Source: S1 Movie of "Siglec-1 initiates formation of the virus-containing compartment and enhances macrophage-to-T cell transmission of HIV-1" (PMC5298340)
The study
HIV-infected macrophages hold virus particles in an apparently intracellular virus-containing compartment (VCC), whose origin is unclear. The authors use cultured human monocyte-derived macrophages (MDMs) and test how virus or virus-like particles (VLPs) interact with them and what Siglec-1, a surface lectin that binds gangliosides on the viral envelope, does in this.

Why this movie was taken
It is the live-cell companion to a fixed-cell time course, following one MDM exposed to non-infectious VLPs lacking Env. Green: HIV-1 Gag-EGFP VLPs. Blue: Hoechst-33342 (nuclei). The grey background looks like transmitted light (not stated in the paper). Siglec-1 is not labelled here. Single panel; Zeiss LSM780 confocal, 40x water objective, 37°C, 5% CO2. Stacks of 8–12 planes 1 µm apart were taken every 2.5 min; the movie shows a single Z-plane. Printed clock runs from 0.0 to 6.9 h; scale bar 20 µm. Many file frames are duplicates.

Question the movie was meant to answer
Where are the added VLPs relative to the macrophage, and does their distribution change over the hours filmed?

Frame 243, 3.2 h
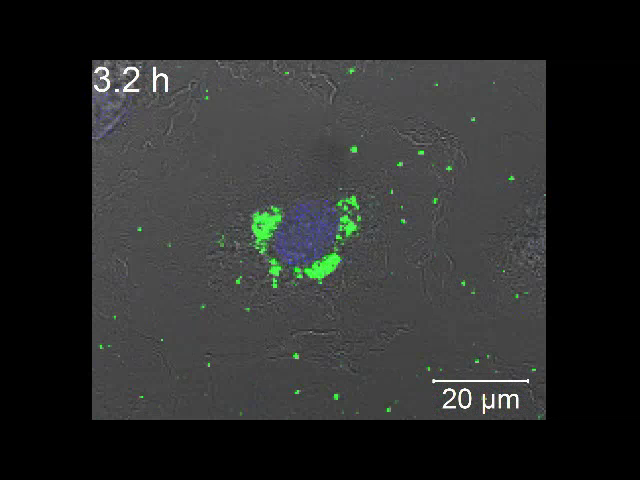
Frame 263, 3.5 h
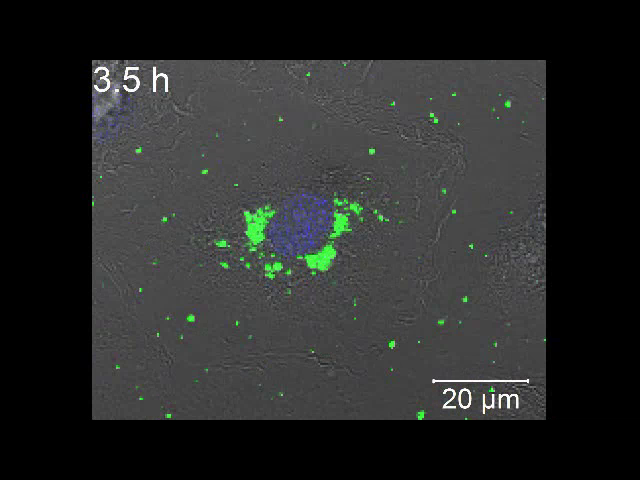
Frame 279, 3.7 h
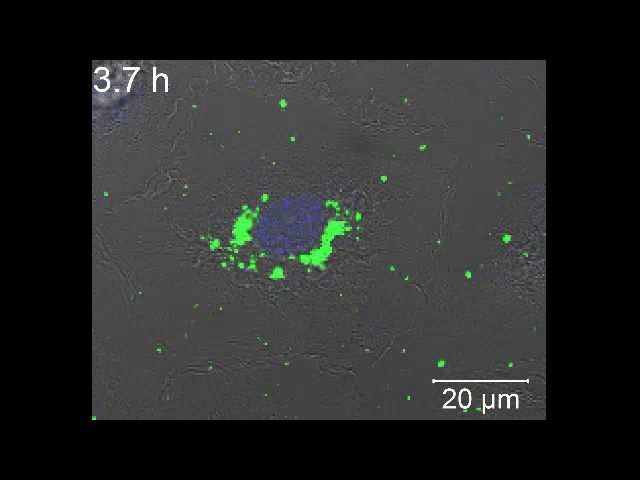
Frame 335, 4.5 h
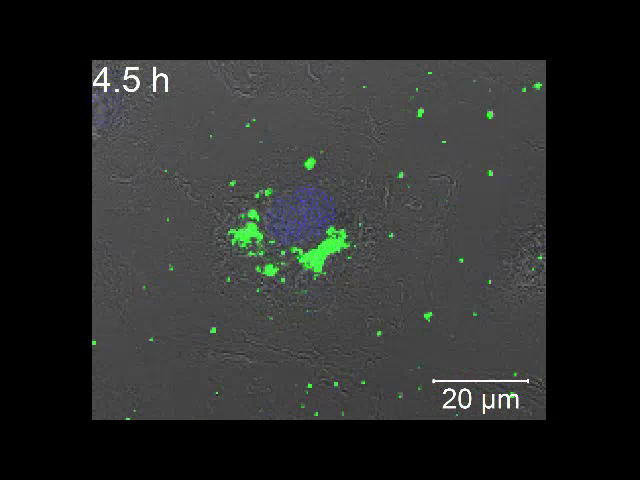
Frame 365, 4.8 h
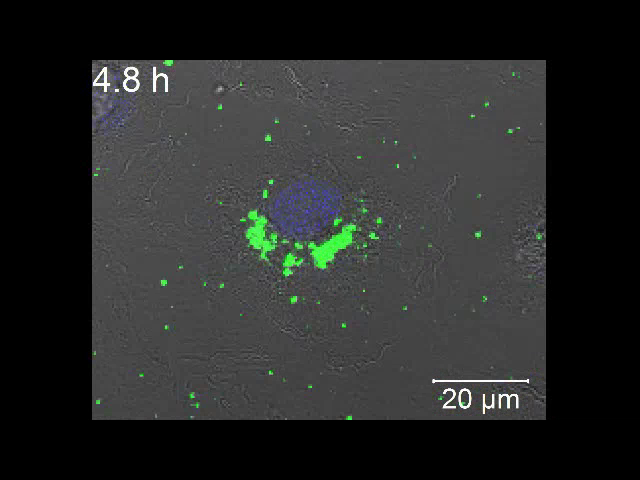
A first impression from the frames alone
VLP stores join, part and exchange partners like a deformable network. Seen: the thread between two stores widens and narrows before becoming a lasting neck at about 3.7 h. The two arms link at about 5.0 h, are continuous from about 5.8 to 6.2 h, and end with a narrow gap. The central segment is continuous first with one arm and later with the other. Known: uninfected macrophages can hold networks connected to the plasma membrane (PMC3751737). Inference: stores may be lobes of one pliable pocket system rather than vesicles that fuse once. Links leaving the single plane could mimic this.

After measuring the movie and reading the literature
Virus-particle stores meet; their seam flickers in one plane
In one macrophage, patches of captured virus-like particles gather into a horseshoe around the nucleus; whether the late seam looks joined or parted depends on display threshold and local brightness, so the movie does not show that the patches are one pliable, connected pocket.

A macrophage given virus-like particles gathers them beside its nucleus. Are the bright stores lobes of one flexible pocket that join, part and change partners? The deciding tests (membrane label, bleaching, full volume) are missing from this movie, so that question stays open.

The large movements are real, in one cell. The left store starts above the nucleus and slides around it, the right-hand stores move down too, and two arms meet below the nucleus by about 5 h as a horseshoe. On the right, a thread between two stores comes and goes at 3.4-3.6 h and becomes a neck 6-11 pixels wide from 3.72 h.

The late joining and parting is weaker. Green is blocky and near saturation, and one plane is shown. The arms are bridged at 9, 3 or 1 of 9 timepoints over 5.90-6.23 h at low, medium or high threshold, and all bottom cuts at 23, 11 or 4 of 46 timepoints after 5.0 h. The seam flips up to 15 times at low threshold while arm interiors never flip, but the seam is also the dimmest stretch. Compared with other cuts of equal brightness it is bridged about as often at medium and high thresholds (0.29 against 0.26; 0.12 against 0.18 in the dimmest bin). At the low threshold it is bridged more often, 0.65 against 0.37, which goes against a pure brightness account. Duplicate frames differ by 2-4%, so compression is not the cause; motion through the plane is open. The final gap is about 0.3-0.6 µm.

One change looks lasting. The weakest angle is at or below 100 degrees in 4-7 of 39 timepoints before 6.62 h and 5-6 of 7 after, at all three thresholds. A central piece leaves the right arm's side for the left's: one event, one cell.

In the second movie one of two cells merges its pieces lastingly and the other stays scattered; repeated parting is in neither, though scale and sampling were coarser.

Particles mark contents, not membrane. Packed vesicles, a network with necks, and fusion could all look like this. EM shows many adjacent filled profiles; fixed cells show arcs with gaps. I favour a moving cluster with a dim seam; the network remains possible.

The source paper reports ring then central concentration. The nearest later paper describes coalescence into a horseshoe at 6 h; compartment fusion was filmed in infected cells, and interconnected compartments in uninfected ones. Only the change of side is left as possibly new, and its mechanism is untested. The authors' Z-stacks could show whether the arms are joined outside this plane.

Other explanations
1. One pliable connected network whose necks open and close (about 18%). For: uninfected macrophages hold interconnected vacuoles with fine tubules (PMC3751737); thickening neck; extra bridging at the lowest threshold. Against: continuity of particles is not continuity of lumen; no direct evidence in either movie. 
2. Closed compartments that truly fuse (about 12%). For: homotypic fusion filmed in volume in infected macrophages (PMC3726685); 1 of 2 S2 cells merges and stays merged. Against: late apparent parting in S1, though at 0.3-0.6 µm. 
3. Focus drift or frame duplication as sole cause: unlikely. Nuclear area stays about 2700-3100 px in the sampled late frames; duplicates differ by 2-4%. Stores moving through the plane is not excluded and is part of the best explanation.

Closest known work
Nearest: PMC11925468 (opened at keyword passages): VLPs added to macrophages line CD98+ tubules at 30 min, coalesce perinuclearly at 2 h and form a 'horseshoe-like VCC' at 6 h. Same: VLPs, cell type, timing, final shape. Differs: pulse-chase time points, no seam followed. 
PMC3726685 (opened at passages): live volumes of infected macrophages show homotypic fusion of two compartments and transient surface connections. Same: stores merge. Differs: Gag made by the cell; no parting in the passages read. 
PMC3751737 (opened at passages): interconnected vacuoles in uninfected macrophages, 'stable but dynamic' over about 1 h. Same: network idea. Differs: membrane probe, no VLPs. 
PMC2743285 (opened at passages): tubular networks by 3D EM, fixed infected cells. 
PMC2267008 (opened at passages): nothing on joining or parting there. PMC10065798 and PMC11757119: search openings only. 
Left as new: only one lasting change of side by a central segment, 1 event in 1 cell, mechanism untested.

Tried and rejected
First nucleus segmentation took the whole frame and was replaced. Right-arm connectivity after 4.05 h discarded: fixed angular seeds no longer fit. 'Continuous 5.8-6.2 h' rejected as threshold-dependent. Compression or duplication as cause of flicker rejected. A specially unstable seam was tested by matching brightness and not supported. A sharp seam jump at 6.65 h was softened: onset varies 6.65-6.73 h. Lumen exchange untestable.

